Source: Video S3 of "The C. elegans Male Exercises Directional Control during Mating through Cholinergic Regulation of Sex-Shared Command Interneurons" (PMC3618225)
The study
The authors use cell ablation, mutants and light-controlled channels to ask which neurons control the direction of a male's movement during mating. PVY and PVX are male-specific interneurons in the tail (pre-anal ganglion).

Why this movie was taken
It is an artificial activation test on a solitary 1-day-old virgin adult male, with no mate present. He carries Pnlp-14::ChR2-YFP, a light-gated cation channel expressed in PVY and PVX (and some other neurons), and was fed all-trans-retinal (ATR), which the channel needs to work. The lite-1(ce314) mutation reduces the worm's own avoidance of blue light; him-5 increases the number of males. In the assay, blue light (470/40 nm) is given as 500 ms flashes while the male moves forward; how many flashes this clip includes is not stated. Fluorescent spots on the body during a flash are GFP in coelomocytes (Punc-122::GFP, a transformation marker), not PVY or PVX. Single stereomicroscope view. At the start the head is at the top and the tail at the bottom. Printed clock: 0 to 9.842 s; playback is slowed. No scale given.

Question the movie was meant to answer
Does the male's movement change when the light flash is given, and if so how and when?

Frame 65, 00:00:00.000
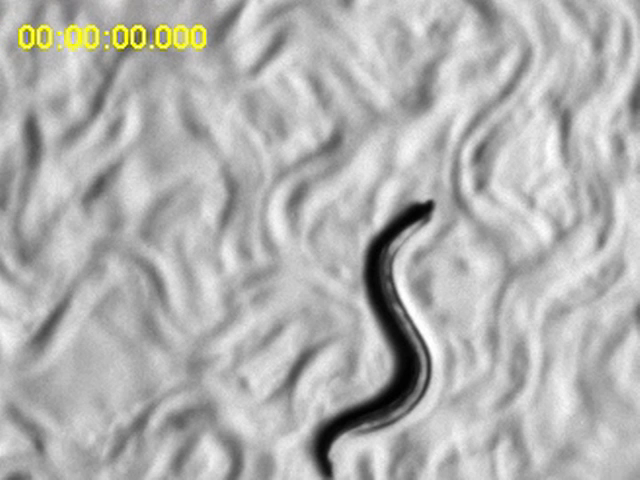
A solitary adult male is carrying a dorsoventral wave of bends along his body, with no mate present and no sign yet that the channel is being driven. Alternating contraction of his dorsal and ventral body-wall muscles makes these bends, which push against the surface. From other work, a wave running head to tail drives him forward, with AVB and PVC as the main command interneurons, and a wave running tail to head drives him backward through AVA, AVD and AVE. During mating, contact sensed by the tail normally makes a male back along his partner. PVY and PVX sit in the tail, are thought to receive this sensory input, and connect to the command circuit, including AVA.

The experiment skips the mate. Blue light should open ChR2, depolarise PVY, PVX and the other nlp-14-expressing cells, and test whether that alone changes his direction.

Right now the body holds a smooth S-shape, with the head turned to one side and no tight coil or kink, consistent with ordinary crawling. One frame cannot show which way the wave travels. No coelomocyte GFP is visible in the transmitted light, so this is probably the pre-flash baseline.

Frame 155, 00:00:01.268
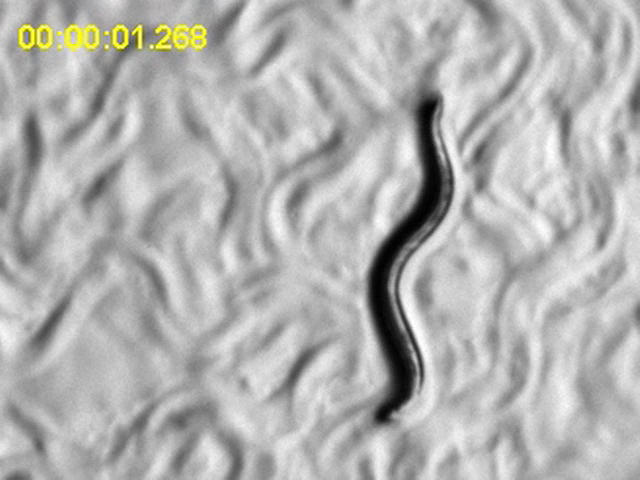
The male is crawling forward, which settles the question the first frame left open: his bends travel from head to tail. Over about 1.3 s his head advances roughly a quarter to a third of a body length and his tail is drawn along behind. The head swings across between about 0.4 and 0.6 s, starting a new bend that the neck and then the anterior body take up. The older bends stay almost fixed on the surface while the body slides through them, so little of the push is lost to slipping.

From other work, head motor circuits set the bending rhythm, and B-type motor neurons, supported by AVB, pass each bend backward by sensing curvature in the segment ahead. That forward circuit is probably dominant here, with AVA relatively quiet.

No coelomocyte GFP appears, and he neither pauses nor reverses. This is probably still unstimulated baseline, the forward movement any light response must interrupt.

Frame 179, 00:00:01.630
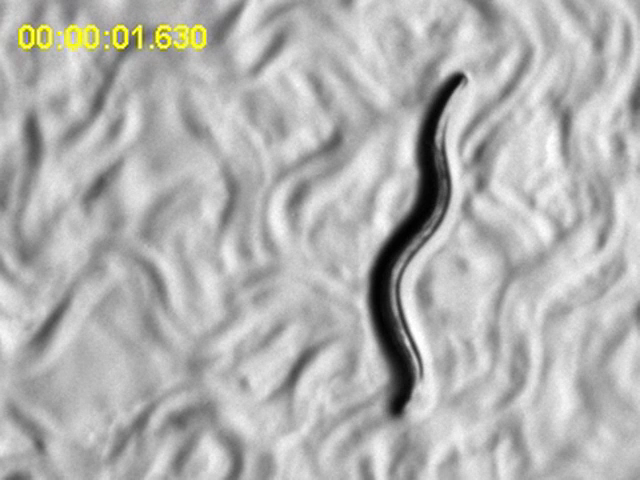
The male keeps crawling forward and is already building his next bend, with no sign of a switch in direction. Over about 0.36 s his head tip advances roughly a tenth of a body length, similar to its earlier pace, while swinging to the side opposite the curve of his neck. Muscle on that side of the head and neck is probably now contracting while its partner relaxes; dorsal and ventral cannot be told apart at this scale.

Farther back, the midbody bends hold their places on the surface as he moves through them. His hooked tail straightens into line with the body ahead, as expected when the wave runs off the rear during forward movement, but it gains only about 5% of a body length, clearly less than the head. Forward thrust at the rear may therefore have dipped briefly before any light, yet the tail, where PVY and PVX lie, never backs up.

No coelomocyte GFP is visible, so this still looks like baseline, with AVB-supported forward drive probably dominating AVA.

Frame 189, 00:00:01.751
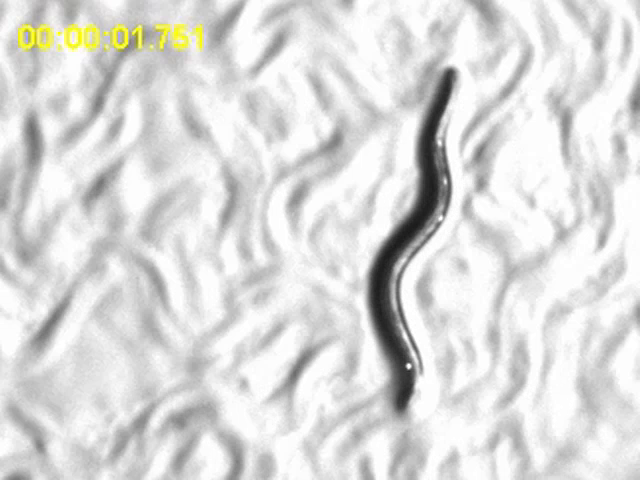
The blue flash has probably just begun, so ChR2 should now be depolarising PVY, PVX and the other nlp-14 cells, but the male has not yet reversed. Coelomocyte GFP lights up as spots along the anterior body and near the tail at 1.691 s and remains at 1.751 s, as the whole field brightens. These spots time the light's arrival, sometime after 1.630 s; they do not report neuronal activity.

His tail still creeps forward and the midbody bends hold their places. His head also edges forward while swinging back and straightening its curve, which could simply be the next phase of the forward rhythm.

From other work, ChR2 opens within milliseconds, so the channel itself is unlikely to be the limiting step. At most about 0.12 s into the flash, the signal probably still has to pass from PVY and PVX to AVA, overcome forward drive, and recruit motor neurons and muscle before his direction can change.

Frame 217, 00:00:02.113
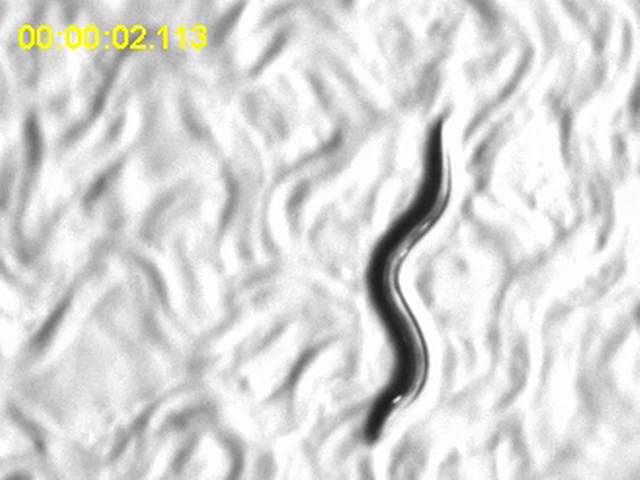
The male has switched from forward to backward crawling while the light is still on, as expected if driving PVY, PVX and the other nlp-14 cells recruits the backward command circuit. He is nearly stalled at 1.812 s, and by 1.872 s both head and tail are moving backward, roughly 0.12 to 0.24 s after light onset. By 2.113 s his head has retreated about an eighth of a body length, faster than he had been advancing.

His tail now leads, swinging aside to start a new bend, while the midbody bends hold their places as he slides back through them. The wave therefore runs tail to head, so this is active reversal rather than loss of forward drive. AVA, with A-type motor neurons, has probably overtaken AVB and the B-type.

Coelomocyte GFP remains visible, so the reversal began during the flash. A spontaneous reversal, residual light sensing or other nlp-14 neurons cannot be excluded from this one response.

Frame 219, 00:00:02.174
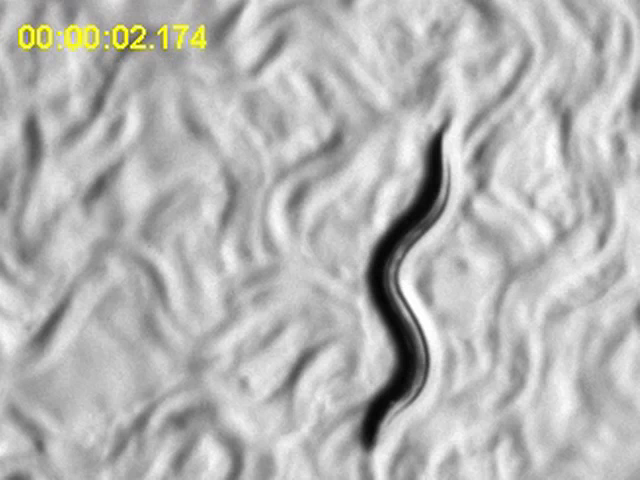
The blue flash has ended, and the male is still backing up as the light-driven current should be shutting off. Coelomocyte GFP was visible at 2.113 s but is gone at 2.174 s, and the whole field has dimmed. The light was therefore on for about 0.42 to 0.54 s, which fits the stated 500 ms flash.

His tail tip moves back by a few percent of a body length and his head follows, while the midbody bends stay nearly fixed on the surface. The body is still sliding backward along its own track, so forward drive has not returned.

From other work, ChR2 closes within tens of milliseconds, so little current should remain in PVY, PVX and the other nlp-14 cells. AVA and the A-type motor neurons are probably still active, and muscle relaxes more slowly. At most 0.06 s of darkness cannot separate this brief carry-over from a self-sustaining backward state; how long he keeps reversing will.

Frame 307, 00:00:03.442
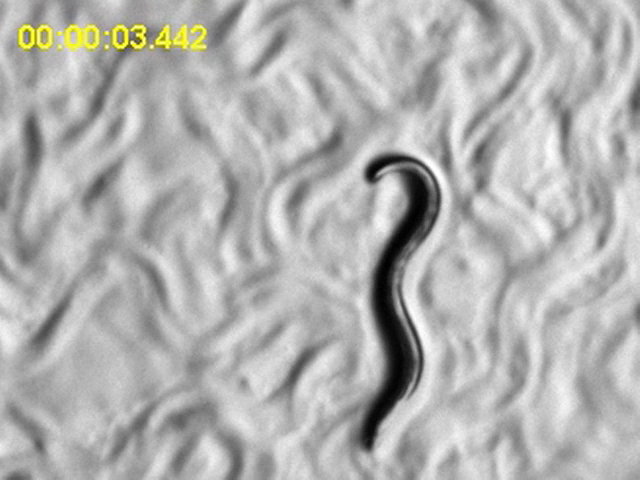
The male goes on backing in the dark for a little over half a second, stalls, then crawls forward again with a deep head turn. His head, midbody and tail retreat most quickly up to about 2.3 s and slow steadily; the midbody stops near 2.7 s and edges forward from about 2.8 s while the head still draws back slightly, and by 3.02 s both ends are moving forward. The reversal therefore outlasts the light by roughly 0.5 to 0.6 s, longer than ChR2 closure should take. Persistent activity in AVA and the A-type motor neurons may carry it, but slow decline of the depolarisation, transmitter signal or muscle contraction itself could do the same. As that activity decays, AVB and the B-type neurons probably regain control.

His midbody bends stay almost in place as he slides back along his track. From 2.78 s the head swings to one side and curls until its tip points back toward the tail, the deepest bend so far, so he leaves his old path. In other work, reversals often end in such sharp turns; whether this one will become a full omega turn is not yet clear.

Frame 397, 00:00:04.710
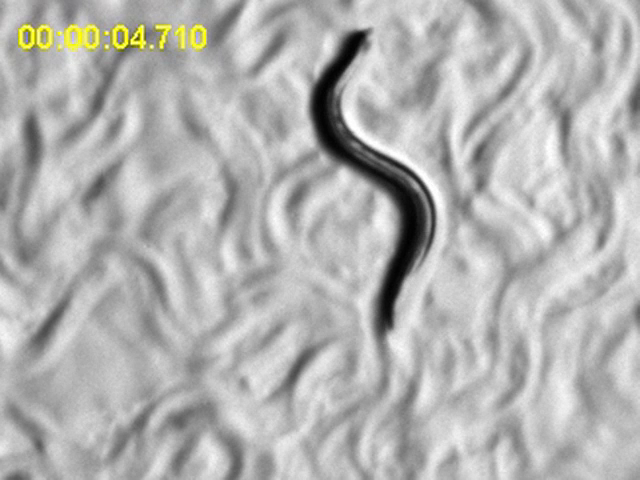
The male is back in steady forward crawling, and the deep head turn after his reversal did not become an omega turn. The curl opens, with the head swinging forward between about 3.62 and 3.86 s, then advancing and bending toward the opposite side by 4.71 s. Alternating head and neck muscle contraction has probably resumed its usual rhythm.

The bend the curl left behind stays almost fixed on the surface while the body slides through it, so it passes from the neck to behind the midbody. The wave again runs head to tail, and the tail follows, advancing more than a third of a body length in 1.27 s, about a third faster than over the same span before the flash. Forward drive has therefore recovered fully, and perhaps overshoots. His overall heading is little changed.

With no coelomocyte GFP and no further reversal, the backward state looks transient: AVB and B-type drive has probably recovered while AVA has quieted. This is only one flash, so a repeat response would help exclude a chance reversal.

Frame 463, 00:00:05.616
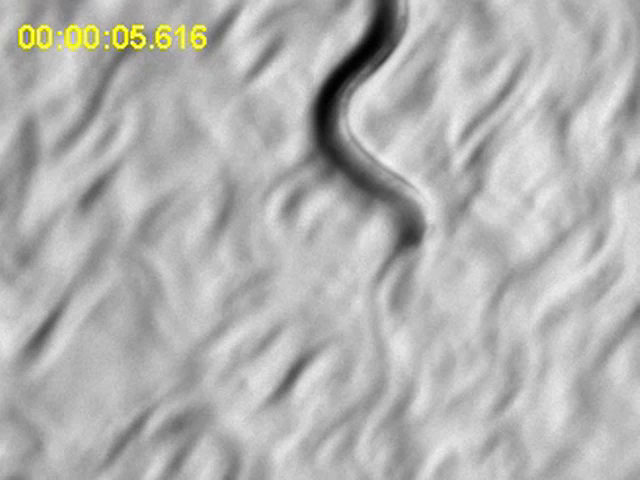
The male keeps crawling forward in the dark, and the backward state shows no sign of returning. His head swings further to one side until about 5.01 s, then turns back toward his direction of travel by 5.13 s and leaves the field by 5.31 s. That swing becomes a new neck bend, while the older bends hold their places as he slides through them. His tail follows the curved track and advances roughly a quarter of a body length in 0.9 s, so the wave still runs head to tail. Head rhythm and B-type motor neurons, supported by AVB, are probably driving this run.

No coelomocyte GFP is visible, though the sudden blur at 5.616 s could hide faint spots. He has now gone about 2.6 s since the reversal without another. With the steady forward baseline, this modestly favours the flash over chance as the trigger, and makes prolonged AVA activity from that flash unlikely.

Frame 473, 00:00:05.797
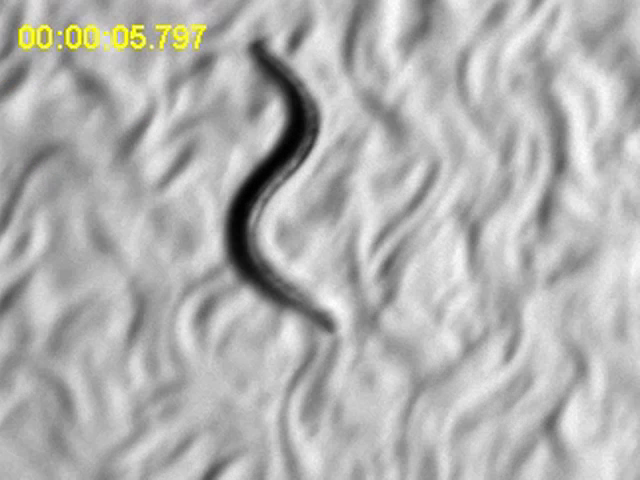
The male is still crawling forward and has not begun a second reversal. His whole body shifts toward the tail side of the view, but the marks on the agar shift with him, so the plate was moved to bring him back into frame. Measured against those marks, his tail advances about 5% of a body length in 0.18 s, close to his earlier pace. The tail end also straightens into line as the midbody bend stays fixed on the surface, so the wave still runs off the rear.

His head is visible again and bends opposite to the midbody, part of a regular S-shape. Head rhythm and AVB-supported B-type drive are probably unchanged.

No coelomocyte GFP shows now that the view is sharp, so the earlier blur was probably plate motion rather than a flash. Moving the plate could jolt touch neurons, which in other work can trigger reversals, yet none follows so far. He is again in a forward baseline, ready for any second flash.

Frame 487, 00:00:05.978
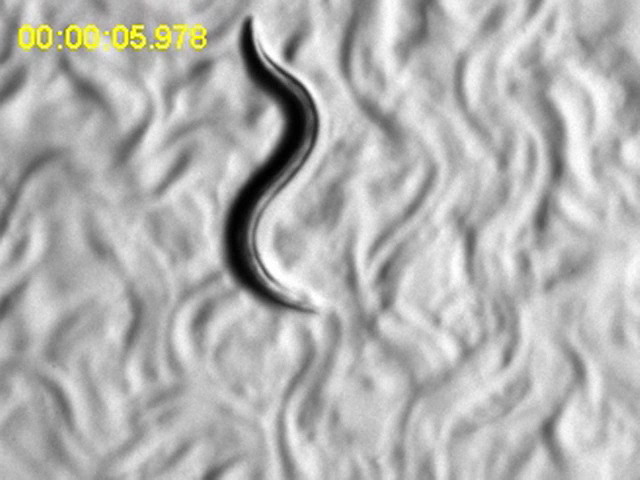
The male is still crawling forward and is starting another bend at the head, with no sign of a second reversal. In 0.18 s his head and tail each advance about 7% of a body length, at least matching his pre-flash pace. His head tip swings from pointing obliquely to pointing along his direction of travel, which gives the neck a new curve opposite to the bend just behind it. Head and neck muscle on the inside of that curve is probably contracting as its partner relaxes.

The two older bends stay almost fixed on the agar while he slides through them. His tail, just straightened, now enters the rear bend and curves along it, so the wave still runs head to tail. AVB-supported B-type drive probably still dominates AVA.

The bright edge along his body appears as focus sharpens and is not coelomocyte GFP. With no flash yet, any touch-evoked reversal from the plate movement also looks less likely.

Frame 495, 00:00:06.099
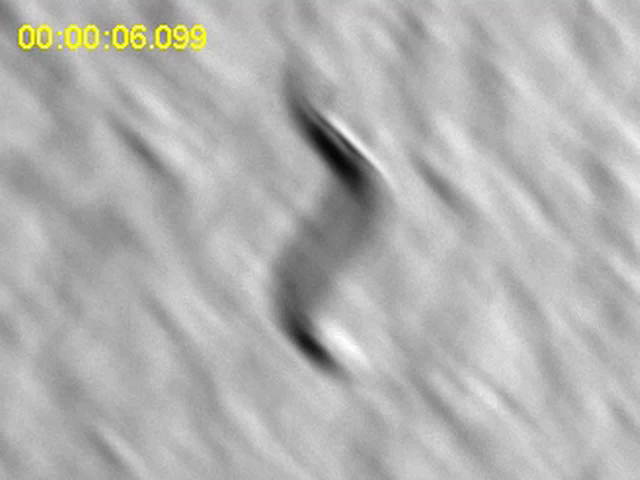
The male shows no detectable change of behaviour over this 0.12 s. His body shifts toward the tail side of the view, but the agar marks smear along the same diagonal, so the plate is being moved again and this is not a reversal. He keeps the same S-shape, with the two main bends in the same order and no coil or sharp turn. That is compatible with AVB-supported forward drive continuing, but the blur hides any small step forward or back, so his direction cannot be read here.

No coelomocyte GFP stands out and the field does not clearly brighten as it did at the first flash, so PVY and PVX are probably still undriven, although smearing could hide faint spots. This second movement may again jolt his touch neurons. A reversal starting in the next few tenths of a second without GFP would therefore point to touch or chance rather than ChR2.

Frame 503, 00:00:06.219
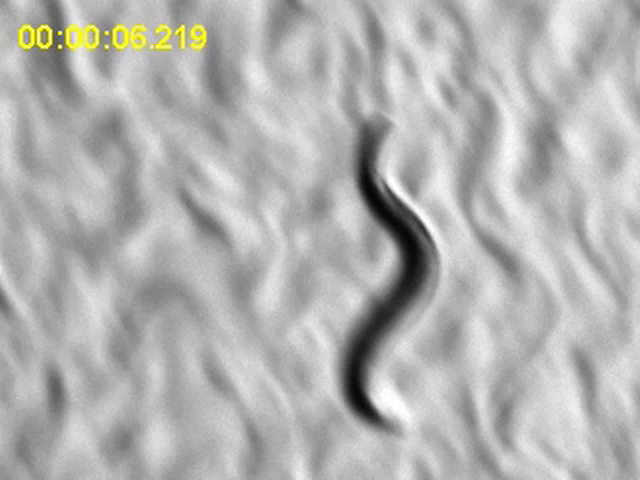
The male is probably still crawling forward, and the second plate movement has not made him reverse so far. He and the agar marks shift together while the plate slows. Measured against those marks, his head advances by perhaps 5% of a body length in 0.12 s and his tail by a little less. The starting frame is smeared, so the distances are rough, but neither end is clearly retreating.

His head tip now curls toward one side, deepening the new neck curve opposite the bend behind it. Muscle on the inside of that curve is probably contracting. The large bend behind it keeps its place on the agar, as in his earlier forward crawling, so AVB-supported B-type drive probably still dominates AVA.

With the image sharper, no coelomocyte GFP spots appear; the bright edges beside the anterior body and tail are refraction. PVY and PVX are therefore probably still undriven. A touch-evoked reversal could still be delayed, but none is under way.

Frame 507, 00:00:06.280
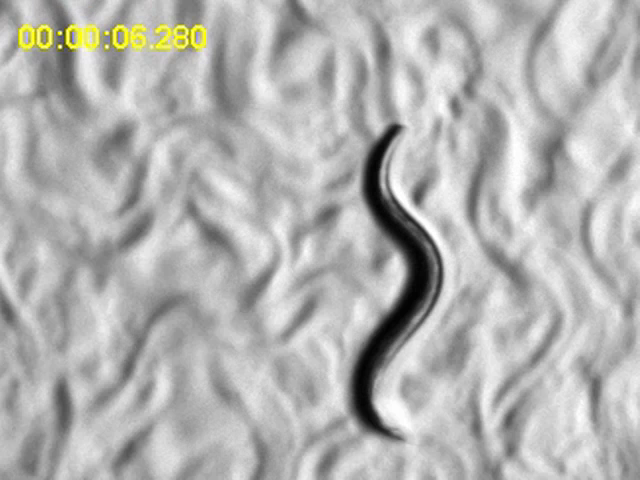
The male shows no clear change of direction over this 0.06 s, and nothing suggests a reversal has begun. He and the agar marks shift together by nearly the same amount as the plate settles. Measured against those marks, his tail moves forward by about 1% of a body length at most, which is within error at his usual pace over so short a time.

The sharper image confirms the new neck curve: the head tip angles to one side and continues smoothly into a bend opposite the midbody one. The midbody and rear bends keep their places on the agar. Head and neck muscle on the inside of the new curve is probably still contracting, with AVB and B-type drive sustaining the forward wave.

No coelomocyte GFP appears, even with focus restored, so PVY and PVX are probably still undriven. He is again a readable forward baseline for any second flash.

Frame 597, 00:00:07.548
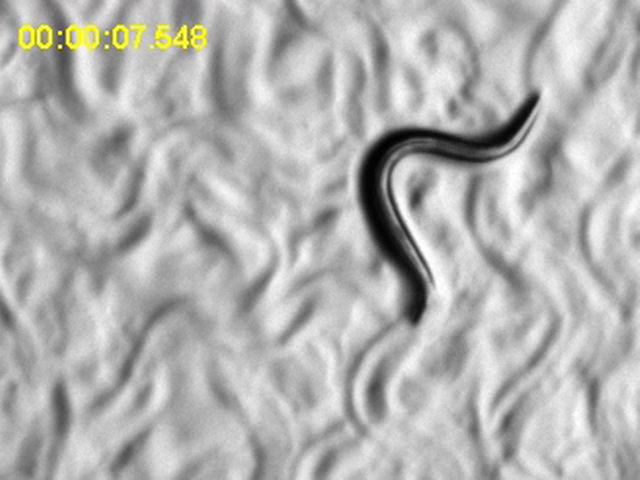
The male keeps crawling forward in the dark but steers onto a new heading. His head swings to one side until about 7.1 s, folding the neck almost at right angles to the midbody, then swings back toward the opposite side by 7.3 s. That deep bend stays nearly fixed on the agar while the body feeds through it. Muscle on its inner side has probably contracted more strongly than in previous cycles, with head motor circuits biasing the rhythm rather than switching direction.

His tail follows at an even pace, about 40% of a body length in 1.27 s, and leaves a groove in the agar that matches the bend it has just left. The wave therefore runs head to tail, with AVB-supported B-type drive probably still dominant.

No coelomocyte GFP appears, and neither plate movement was followed by a reversal. About 4.5 s of forward movement since the flash response makes touch less likely as a confound and modestly weakens chance as its explanation.

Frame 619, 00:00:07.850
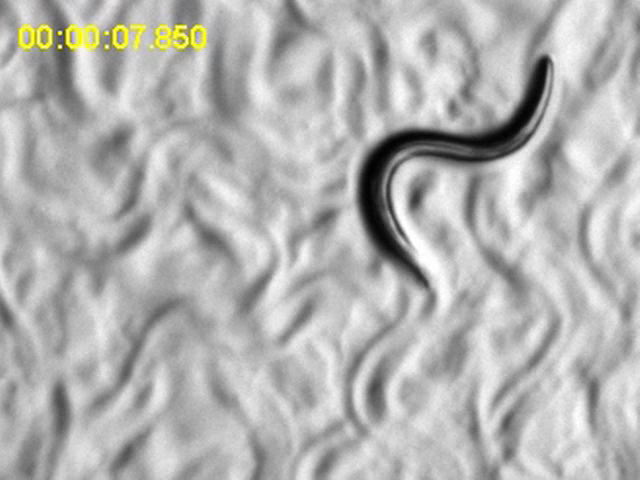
The male keeps crawling forward in the dark while deepening the next bend of his rhythm, with no sign of a second reversal. His head and tail each advance about 10% of a body length in 0.3 s, matching his earlier pace. The head swings away from its sideways course and the curve behind it deepens, opposite to the large bend farther back. Muscle on the inside of this neck curve is probably contracting while its partner relaxes.

The large bend holds its place on the agar as the body feeds through it, and the hooked tail straightens into the path ahead. The wave still runs off the rear, consistent with B-type motor neurons and AVB dominating AVA.

His tail-to-head axis still lies roughly 25 to 30 degrees off its direction before the deep bend, so the steering persists for now, although the head's return swing may yet reduce it. No coelomocyte GFP or field brightening appears, so PVY and PVX are probably still undriven by light.

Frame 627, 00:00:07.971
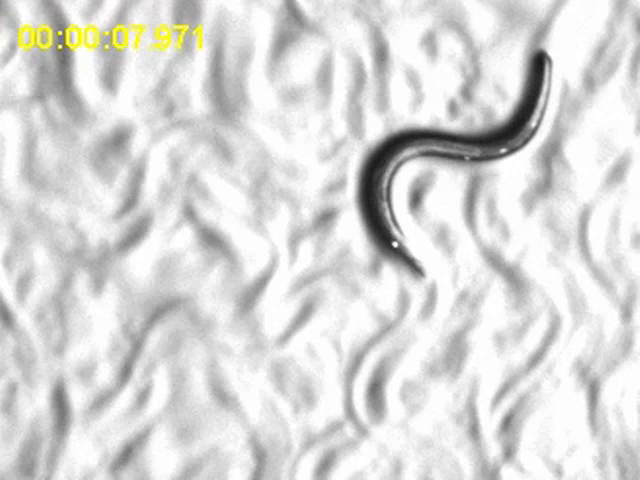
The second blue flash has begun, so ChR2 should again be depolarising PVY, PVX and the other nlp-14 cells, but the male has not yet reversed. Coelomocyte GFP is absent at 7.850 s, faint at 7.910 s and clear at 7.971 s, near the tail and along the anterior body, as the field brightens. The fainter first signal probably reflects light covering only part of that exposure, not neuronal activity building up.

His tail still advances about 3% of a body length and the large bend holds its place on the agar, so the forward wave persists. His head gains only about half as much, almost all of it before 7.910 s, then mainly edges sideways. This may be an early stall as AVA begins to oppose AVB, but the step is small and could belong to the head swing.

At most about 0.12 s into the light, this delay resembles the first trial. He has run forward for nearly 5 s since that reversal, so backing within the next 0.1 to 0.2 s would strongly support the flash over chance.

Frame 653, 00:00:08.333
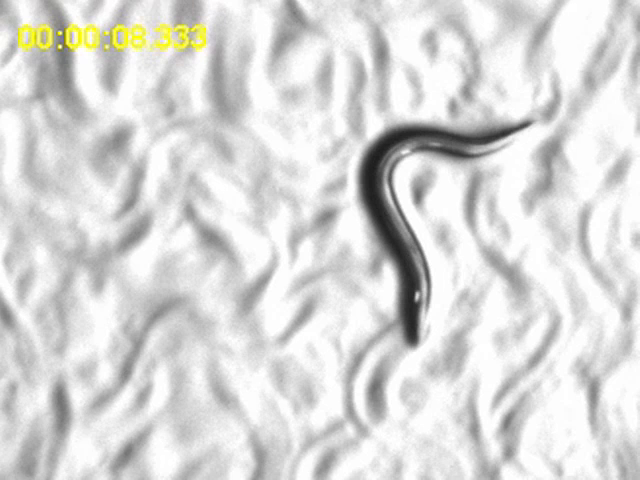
The male has reversed again during the second flash, on the schedule set by the first, which makes chance a poor explanation. He is almost stalled at 8.031 s, and by 8.091 s his head and tail are both backing, about 0.18 to 0.24 s after light onset. His tail then retreats nearly a fifth of a body length by 8.333 s, faster than he had been advancing.

The tail leads and curves into a new bend, while the large midbody bend holds its place as he slides back through it. The wave again runs tail to head, so AVA and the A-type motor neurons have probably overtaken AVB and the B-type. The neck curve opens and the head sweeps aside as it is drawn back, perhaps partly because forward head bending weakens.

The coelomocyte spot near the tail persists, so the light is probably still on. Residual light sensing and other nlp-14 neurons remain possible causes, because repetition excludes neither.

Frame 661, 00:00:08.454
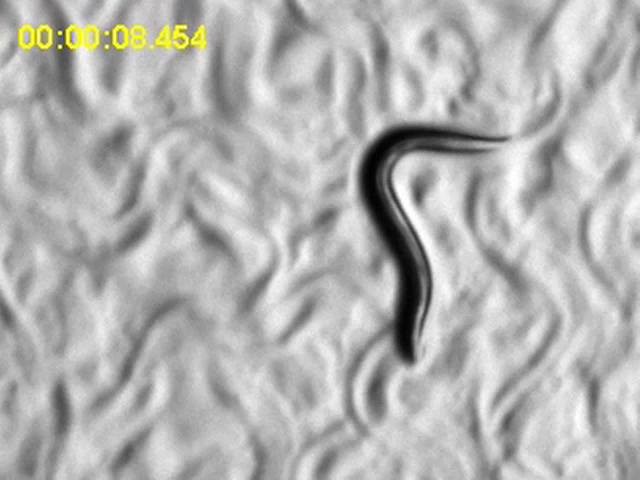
The second flash has ended and the male is still backing up, as he was when the first one went off. The coelomocyte spot near his tail is clear at 8.333 s, faint at 8.393 s and gone at 8.454 s as the field dims, so the light probably went off during the 8.393 s exposure. With onset near 7.91 s, that gives about half a second of light, matching the stated 500 ms.

His tail and head each retreat about 5 to 7% of a body length at an even pace. That is probably slower than his fastest backing during the flash, but still faster than his forward crawl. The large midbody bend holds its place, and the head straightens as it is drawn back, leaving a curved groove ahead of it.

ChR2 current in PVY, PVX and the other nlp-14 cells should be largely gone, so AVA and A-type activity probably carries him for now. Only about 0.1 s of darkness has passed, too little to show persistence; the first reversal outlasted its light by 0.5 to 0.6 s.

